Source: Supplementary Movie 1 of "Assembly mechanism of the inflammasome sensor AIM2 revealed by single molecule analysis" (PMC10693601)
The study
The authors combine optical traps with confocal fluorescence microscopy to watch purified human AIM2, a sensor of foreign double-stranded DNA, interact with single DNA molecules in vitro. There are no cells.

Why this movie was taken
It examines AIM2 still carrying its maltose-binding protein tag (MBP-AIM2), for comparison with untagged AIM2. One lambda-phage DNA molecule is held stretched horizontally between two optically trapped, streptavidin-coated polystyrene beads (about 3.1 µm across), the large discs at left and right. The protein carries Alexa Fluor 488, displayed in green; no DNA stain is mentioned, so the DNA itself is not expected to be visible. MBP-AIM2 is at 250 pM in 50 mM NaCl. Single panel of successive 2D confocal scans, 18 frames; representative of 5 movies. The general imaging settings give 100 nm pixels; the real time between frames is not stated, and no clock or scale bar is evident in the frames supplied.

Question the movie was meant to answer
How does fluorescent MBP-AIM2 behave over time on the DNA between the beads?

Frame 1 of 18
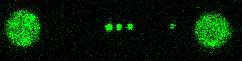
AIM2 is a cytosolic sensor that detects misplaced double-stranded DNA. Its HIN domain contacts only the phosphate backbone (PMC10085679), so binding is largely regardless of sequence, and its pyrin domain can then self-associate and recruit ASC to build an inflammasome. Here only the first steps can occur, because the system is purified MBP-AIM2 and one lambda DNA held between two beads, with no ASC or caspase-1. In other work, an N-terminal MBP tag masks the pyrin domain's oligomerizing surface and weakens DNA binding (PMC4525163), so the movie asks whether tagged protein stays put, slides, leaves or gathers into clusters.

MBP-AIM2 is already on the DNA: three bright Alexa 488 spots sit near mid-tether, roughly 1 µm apart judging by the bead diameter, and a dimmer one lies closer to the right bead. All four fall on one straight line, that of the unseen DNA, which argues for bound rather than free protein. Most of the tether carries no detectable protein, as expected at 250 pM. The leftmost spot gives about 1.5 times its neighbour's signal and may hold more molecules; the authors' legend calls the bound species oligomers, but spot brightness cannot give molecule number without calibration. The dim spot is broken across scan lines, which few photons, blinking or movement during the scan could each produce. The bead signal may be adsorbed protein or bead background. One frame cannot yet separate stable binding from diffusion.

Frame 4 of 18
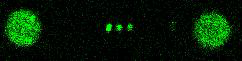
MBP-AIM2 is holding its positions on the DNA rather than sliding freely. The three mid-tether spots keep their order and spacing across these four scans, with no resolvable net movement along the tether, merging or new arrivals. A protein diffusing in one dimension would be expected to wander and change those gaps, although the unknown frame interval prevents setting a limit on its diffusion. The HIN domain's electrostatic contacts with the phosphate backbone, favoured by 50 mM NaCl, probably keep it bound.

The protein nearer the right bead stays at its site through all four scans, so its binding is not a brief encounter, but it fades to a faint trace in the fourth. The trio's summed signal is level for three scans and then drops by about a quarter, with each of its members weaker than at the start by roughly a fifth to a third. A loss shared by separate molecules at different sites points to photobleaching as the commonest cause, since independent dissociation would not be expected to dim all of them together. The deeper fade near the right bead may add blinking to this.

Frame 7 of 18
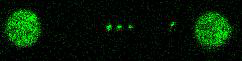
MBP-AIM2 stays where it bound, and the protein nearer the right bead never left for good: it is visible again at the same site in all three new scans. Recovery at exactly that site points to dye blinking or too few photons in the faint scan, since at 250 pM a replacement molecule landing there so soon would be improbable, though not excluded. It returns at only about two-thirds of its starting signal, so some label has probably been lost as well.

All three members of the trio have dimmed steadily while keeping their positions, so that the leftmost and middle ones now give a bit under half of their first-scan signal and the third only about a quarter. The leftmost is still the brightest. A gradual, shared decline fits photobleaching of sites that each carry several labelled molecules, as the authors' term oligomers implies; some loss of subunits from the DNA is possible, and intensity alone cannot separate the two. The trio's spacing is unchanged and no new spot appears, so the dimming is not explained by protein sliding away, and nothing here shows clusters growing.

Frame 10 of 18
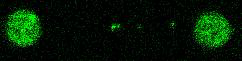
MBP-AIM2 now begins to move along the DNA, in occasional steps. The leftmost molecule or small group keeps its place for one scan, then shifts about 0.4 µm toward its middle neighbour, roughly halving their gap, and stays there. One scan later the third member of the trio, already faint, disappears from its site and a faint signal appears 0.8 to 1 µm nearer the right bead.

The middle protein, the one near the right bead and the beads themselves hold position, so stretching or drift of the whole tether cannot explain these shifts. Intermittent sliding or short hops, with the HIN domain briefly loosening its electrostatic grip on the backbone, is more likely; the related sensor IFI16 also diffuses along lambda DNA, and does so with its HIN domains alone (PMC4829420). For the faint molecule, dissociation and a new binding event remain possible.

The approaching pair still looks two-lobed, so proximity is visible but oligomerization is not.

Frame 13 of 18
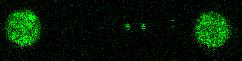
MBP-AIM2 is now clearly mobile on the DNA. In the first new scan the close pair is replaced by a single, somewhat dimmer spot, while the faint neighbour toward the right bead becomes about four times brighter and lies about 0.3 µm further on. One member of the pair may have travelled some 2 µm to join that neighbour. The brightness modestly favours this: the neighbour now holds about twice the signal the third protein had before it moved, and keeps most of it for three scans, while the spot left behind ends with a little over half of the pair's. The jump is much longer than any other seen, however, so the pair coalescing while a dye recovered, or one protein leaving and another binding, is not excluded. Three spots remain where there were four.

The remaining left spot then advances 0.6 to 0.7 µm and another 0.3 µm over the next two scans, narrowing its gap to the bright neighbour from roughly 2.3 to 1.4 µm. The neighbour, the weak protein near the right bead and the beads hold nearly still, so this is not tether drift. With no energy source described, thermally driven sliding is likely; two steps one way do not show directed movement, though slow residual flow along the DNA could also push a loosely held protein.

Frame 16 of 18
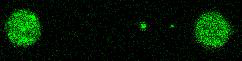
The mobile MBP-AIM2 keeps sliding along the DNA until it reaches its neighbour, and the two can no longer be resolved as separate. It advances about 0.3 to 0.4 µm in each of two scans, narrowing the gap from roughly 1.4 to 1.1 to 0.7 µm, and in the last scan a single brighter spot sits where the neighbour has been all along. That spot's signal is about the sum of the two just before, and about twice the neighbour's alone, which favours the two proteins meeting over the mobile one simply dissociating or bleaching.

The steps now run consistently one way. Five in a row can occur by chance in unbiased diffusion, with odds of about one in sixteen for either direction, but their similar size also fits a gentle push such as residual flow. The still beads and neighbour rule out drift of the tether, not flow, because tightly bound protein would stay put while a loosely held one was carried; IFI16, a related sensor, shows net motion along DNA in the direction of flow (PMC4829420). The protein near the right bead fades to a trace for one scan, then returns at its site, as before, probably through blinking.

Co-localization may reflect an AIM2–AIM2 contact or one protein blocked by another; staying together in later scans would support, but not prove, a contact.

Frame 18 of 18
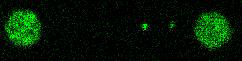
MBP-AIM2 stays gathered at the site where the mobile protein met its neighbour. For two more scans only one spot is resolved there, and it creeps about 0.15 µm further toward the right bead, a small shift but larger than the localization error. A free molecule that had been moving 0.3 to 0.4 µm per scan could have separated visibly, so this modestly favours capture by its neighbour, perhaps through AIM2–AIM2 contact, with the joined protein moving little. Its signal stays above what the neighbour gave alone in any earlier scan, as expected if both are still present. Two scans are few, though, and the signal drops by about a fifth in the last one, so bleaching or loss of some molecules remains possible, as does chance proximity.

The protein near the right bead keeps its site and brightens again in the last scan, which fits flickering dyes rather than steady loss, and no new protein lands on the empty DNA.

Across the movie, tagged AIM2 pauses, slides and comes together, reducing four resolved spots to two. The authors' legend describes these spots as diffusing oligomers, and the behaviour here fits that. Assembly is plausible despite the MBP tag, but these scans cannot count molecules or show that pyrin domains are engaged.

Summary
AIM2 detects misplaced double-stranded DNA. Its HIN domain contacts only the phosphate backbone (PMC10085679), and neighbouring molecules can then assemble through further contacts. Here only purified MBP-AIM2 and one stretched lambda DNA are present. The frame interval is unknown, so times are frame numbers, and distances carry about 15% uncertainty from the scale.

From frames 1 to 8, four sites of bound MBP-AIM2 kept their positions while all of them dimmed, the trio to about 40% of its first signal, most simply through bleaching. In frame 9 the leftmost protein moved about 0.4 µm toward its middle neighbour. By frame 10 the faint third protein had apparently relocated 0.8 to 1 µm. In frame 11 the close pair became one dimmer spot and the faint neighbour brightened about fourfold; brightness modestly favours one member having joined the neighbour, but the transfer itself was not seen. From frames 12 to 15 the left protein slid toward that neighbour. From frame 16 to 18 only one spot was resolved there, with about the summed signal of the two. The protein near the right bead kept its site throughout. Thermal sliding between pauses could explain most of this, although every resolved step went toward the right bead.

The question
The movie answers this largely at the level of behaviour: MBP-AIM2 diffuses along the DNA. It stays bound for many scans, holds position (frames 1–8), moves along the tether (frames 9–15), and comes together with another protein (frame 16), remaining unresolved from it through frame 18. Stationary beads and the fixed protein near the right bead rule out whole-tether drift, but not a weak flow acting on loosely held protein. Sliding is best supported in frames 12–15; frames 10–11 could also involve unbinding, rebinding, blinking or bleaching. The authors' legend calls the moving species oligomers, and gradual loss of signal at each site fits several labels per spot. Four spots become two, but molecule number, true contact and diffusion coefficient are not established here. Without the untagged protein, the tag's effect cannot be judged.

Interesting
First, mobility differs between molecules: the protein near the right bead never left its site, while others paused and then moved. Local sequence, DNA damage or oligomer size could set this; in IFI16, mobility falls as clusters grow (PMC4829420). Yet the protein that stayed put here was the dimmest at the start, so size alone is an awkward explanation. The difference is clear; its cause is not. Mapping pause sites across many tethers and counting bleaching steps would test it.

Second, all the resolved steps run one way. Chance, residual flow or a bias along the DNA could each produce this, and one tether cannot separate them; IFI16 drifts with flow (PMC4829420). My confidence in a real bias is low to moderate. Comparing step directions across tethers, and reversing or stopping the flow, would settle it.

Third, the mobile protein remained with its neighbour after they met, despite the MBP tag, which in other work masks the pyrin domain's oligomerizing surface (PMC4525163). HIN contacts or incompletely blocked pyrin domains could hold them, or one may simply obstruct the other. The conserved signal makes the meeting itself likely; my confidence in a contact is low to moderate, with only three scans of co-localization. Two-colour AIM2, pyrin deletion or interface mutants, and tag cleavage, each with measured co-localization lifetimes, would test this.

